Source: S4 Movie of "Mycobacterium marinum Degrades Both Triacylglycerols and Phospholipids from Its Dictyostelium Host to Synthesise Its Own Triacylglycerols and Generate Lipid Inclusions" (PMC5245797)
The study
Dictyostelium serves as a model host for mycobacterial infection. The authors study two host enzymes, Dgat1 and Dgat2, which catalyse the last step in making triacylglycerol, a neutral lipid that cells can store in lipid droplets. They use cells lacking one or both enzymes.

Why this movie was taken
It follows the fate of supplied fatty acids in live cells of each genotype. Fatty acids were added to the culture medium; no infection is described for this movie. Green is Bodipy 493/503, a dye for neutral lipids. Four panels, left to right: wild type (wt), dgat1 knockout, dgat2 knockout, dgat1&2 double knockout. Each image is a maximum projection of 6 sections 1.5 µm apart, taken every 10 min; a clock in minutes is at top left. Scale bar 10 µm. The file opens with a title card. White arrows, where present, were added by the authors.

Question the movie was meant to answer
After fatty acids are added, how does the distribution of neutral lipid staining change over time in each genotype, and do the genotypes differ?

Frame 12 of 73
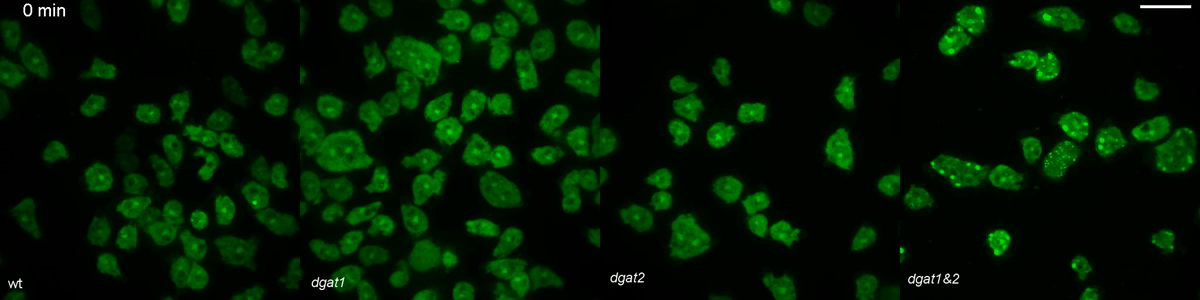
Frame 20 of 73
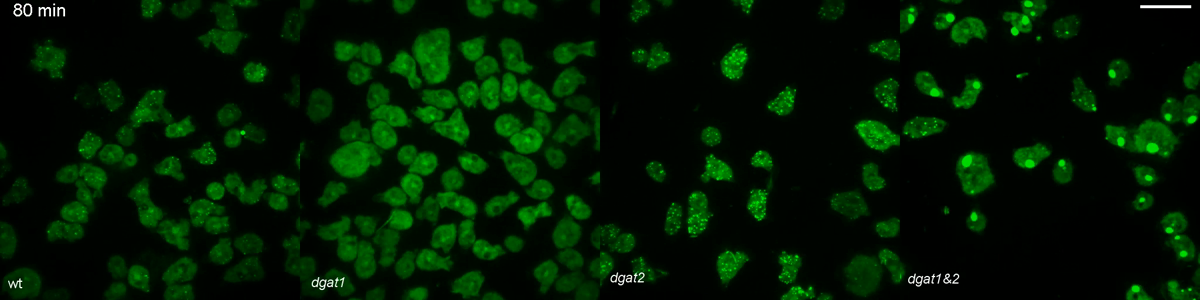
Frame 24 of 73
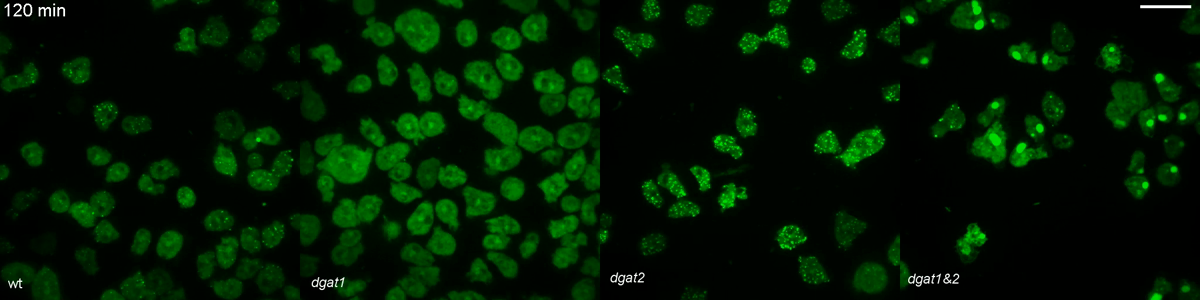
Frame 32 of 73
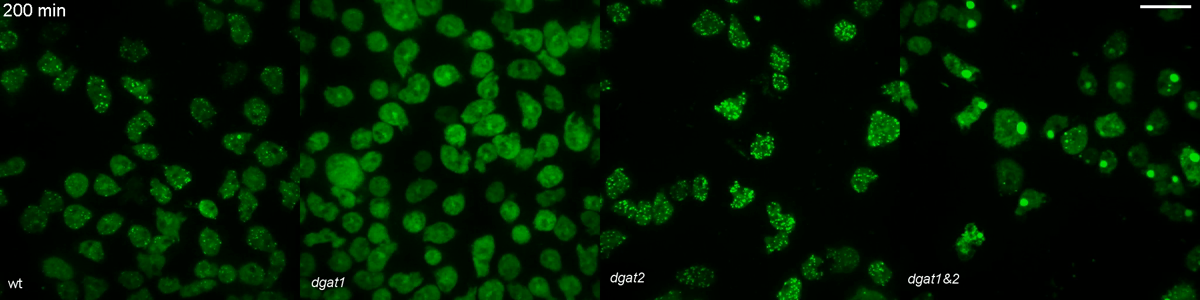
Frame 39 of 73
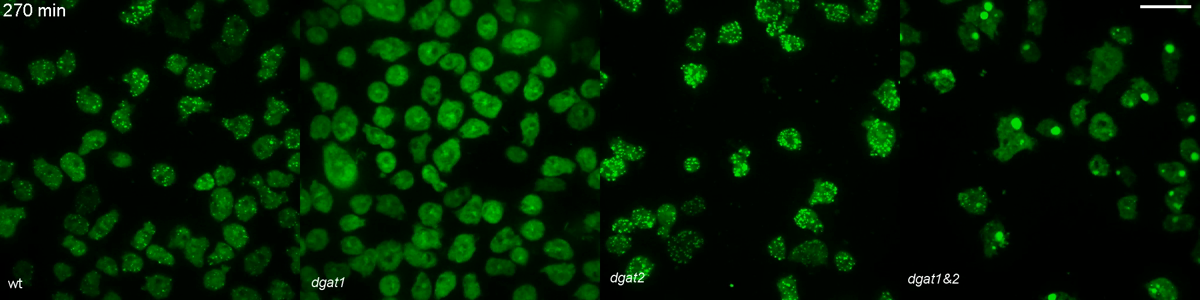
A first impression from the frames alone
Large lipid bodies appear only when Dgat2 is lost in addition to Dgat1. Seen: dgat1 cells stay diffuse for 510 min, while double-knockout cells concentrate stain into one or a few large compact bodies, in most cells by 60 min. If Dgat2 did nothing in dgat1 cells, the two panels should look alike. Inference: Dgat2 may route some acyl chains into a form that makes no visible droplet (membrane lipid, ether lipid, very small droplets), so that without it lipid piles up as a mass. dgat1 cells have neither droplets nor masses, so where their fatty acids go is unexplained: burned, put into phospholipid, or not taken up.

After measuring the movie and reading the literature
Fat-fed double mutants build large lipid bodies
When fed fatty acid, amoebae lacking both fat-making enzymes gather the lipid stain into one or a few large lumps (18 of 23 cells at one hour) while amoebae lacking only the first stay evenly stained (1 of 47); the source paper already shows this and identifies the lumps as overgrown endoplasmic reticulum membrane.

What the movie cannot test comes first: no Dgat2 rescue, one strain per genotype, and no lipid classes in dgat1 cells. So why the two mutants differ is untested; that they differ is seen.

Amoebae fed palmitate normally store it in small droplets. Wild type and dgat2 cells do so here, dgat1 cells stay evenly stained, and the double knockout (DKO) gathers stain into one or a few large bodies. At 60 min, 18 of 23 DKO cells have a body against 1 of 47 dgat1 cells; a stricter cut-off gives 16 of 23 against 0 of 47. From 10 to 500 min the stricter score gives 729 of 1462 DKO and 1 of 3182 dgat1 cell-frames, repeated views of one field each. A count without cell segmentation agrees.

Several measurements narrow the claim. Bodies are already present in 7 of 21 DKO cells at 0 min (1 of 21 on the strict score), a frame the paper prints as unfed. On the strict score DKO is below half at 120 min (14/30) and at 500 min (14/39). Some DKO cells hold small puncta instead. The cytoplasm dims as bodies grow, and body pixels sit near the display ceiling, so the movie shows where dye goes, not how much lipid is stored.

Crowding does not explain the contrast: isolated dgat1 cells score 10/765, crowded DKO cells 269/397.

The reader's explanation is partly right. The source identifies the bodies as knots of rough endoplasmic reticulum (ER): they hold an ER marker and fatty-acid and lyso-phospholipid analogues, lack an endosome marker, and are membrane by electron microscopy. dgat1 cells are not wholly unexplained: they show long ER strands, called intermediate. Ether lipid as Dgat2's product is unlikely. Trace Dgat2 triacylglycerol synthesis in dgat1 cells is a plausible cause, because another paper reports it absent in the double. Against it, the source's plate shows a weak labelled triacylglycerol band in DKO and no dgat1 lane. I lowered that cause to about 50%. A strain peculiarity remains open.

The finding is in the source: text, Figs 5 and 6C, S2-S4 Figs. No other opened movie has knockouts. Only the time-course counts and the crowding control are added. Du et al. 2014, the origin of the mutants, could not be opened. Interest is low.

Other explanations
1. Clone or second-site difference in the DKO strain. For: one strain per genotype, bodies already present at 0 min. Against: nothing decisive; no rescue found in what I could open. Untested. About 30%.
2. Fatty acid or dye per cell set by crowding. For: the dgat1 field is denser (47-70 against 21-39 cells in the single frames counted). Against: isolated dgat1 cells 10/765 against crowded DKO cells 269/397; dgat2 is as sparse as DKO and makes small droplets. Dish-wide dose is not tested. About 3%.
3. Dgat2 makes ether lipid in dgat1 cells. Against: later papers say Dgat2 can replace Dgat1 for TAG but not the ether lipid, and dgat1 lacks it. About 3%.
4. Lower uptake or more burning in dgat1. For: no droplets or masses; mitochondria lie beside the ER strands in both mutants. Against: dgat1 ER shows strands after feeding. Uptake and oxidation unmeasured. About 10%.
5. Display artefact or dye redistribution alone. For: ceiling and dimming DKO cytoplasm. Against: body area roughly doubles; EM, GFP-HDEL and analogues show the same structures. About 3%.
6. Steryl-ester stores in DKO. For: a sterol-ester band is present in DKO total lipids (Fig 9C1, D1) and could explain the small puncta. Against as the large bodies: they are ER by EM. About 3% for bodies; open for puncta.

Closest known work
Nearest: PMC5245797 (source, opened): same movie, same contrast, ER identity shown. Left as new: only counts over feeding time, the 0 min bodies, and the crowding control.
PMC5612234 (opened by passages): same genotypes, palmitate 3 h; droplets appear absent in dgat mutants; TAG strongly reduced in dgat1, absent in the double; says membrane lipids accumulate in DKO ER. Differs: fixed cells, no body kinetics.
PMC7375469 (opened by passages): Dgat2 knockout has no phenotype; dgat1 lacks TAG and ether neutral lipid; DKO grows badly on bacteria.
PMC11541544 (opened by passages): Dgat2 can replace Dgat1 for TAG, not ether lipid; LPIN2 mutant phospholipids not visibly raised.
PMC6547635 (opened by passages): mouse fat, DGAT1 protects the ER, enzymes compensate; different system.
PMC4000106 (Du et al. 2014): tried, not in open collection; known only through citing text, so it may already hold a rescue.
Yeast quadruple-acyltransferase mutant with ER proliferation: known only as the source's citation.

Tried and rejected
Local-maximum puncta count per cell: scored 10-13 in diffuse dgat1 cells, so it does not measure droplets. Body cut-off of 1.6-1.8x median: too loose, counts clustered droplets and texture; 2.0x and 2.5x kept, and 2.0x still picks up dgat2 clusters. Late decline of DKO bodies: seen at both cut-offs but not pursued, since the cell mix and cytoplasm brightness change and bodies sit near the display ceiling. Body fusion from puncta: not tracked at 10 min intervals. Final frame not used because arrows hide bodies. Sizes kept in pixels: by the printed bar cells would be only about 5-6 µm across (by eye), so the bar may be wrong.

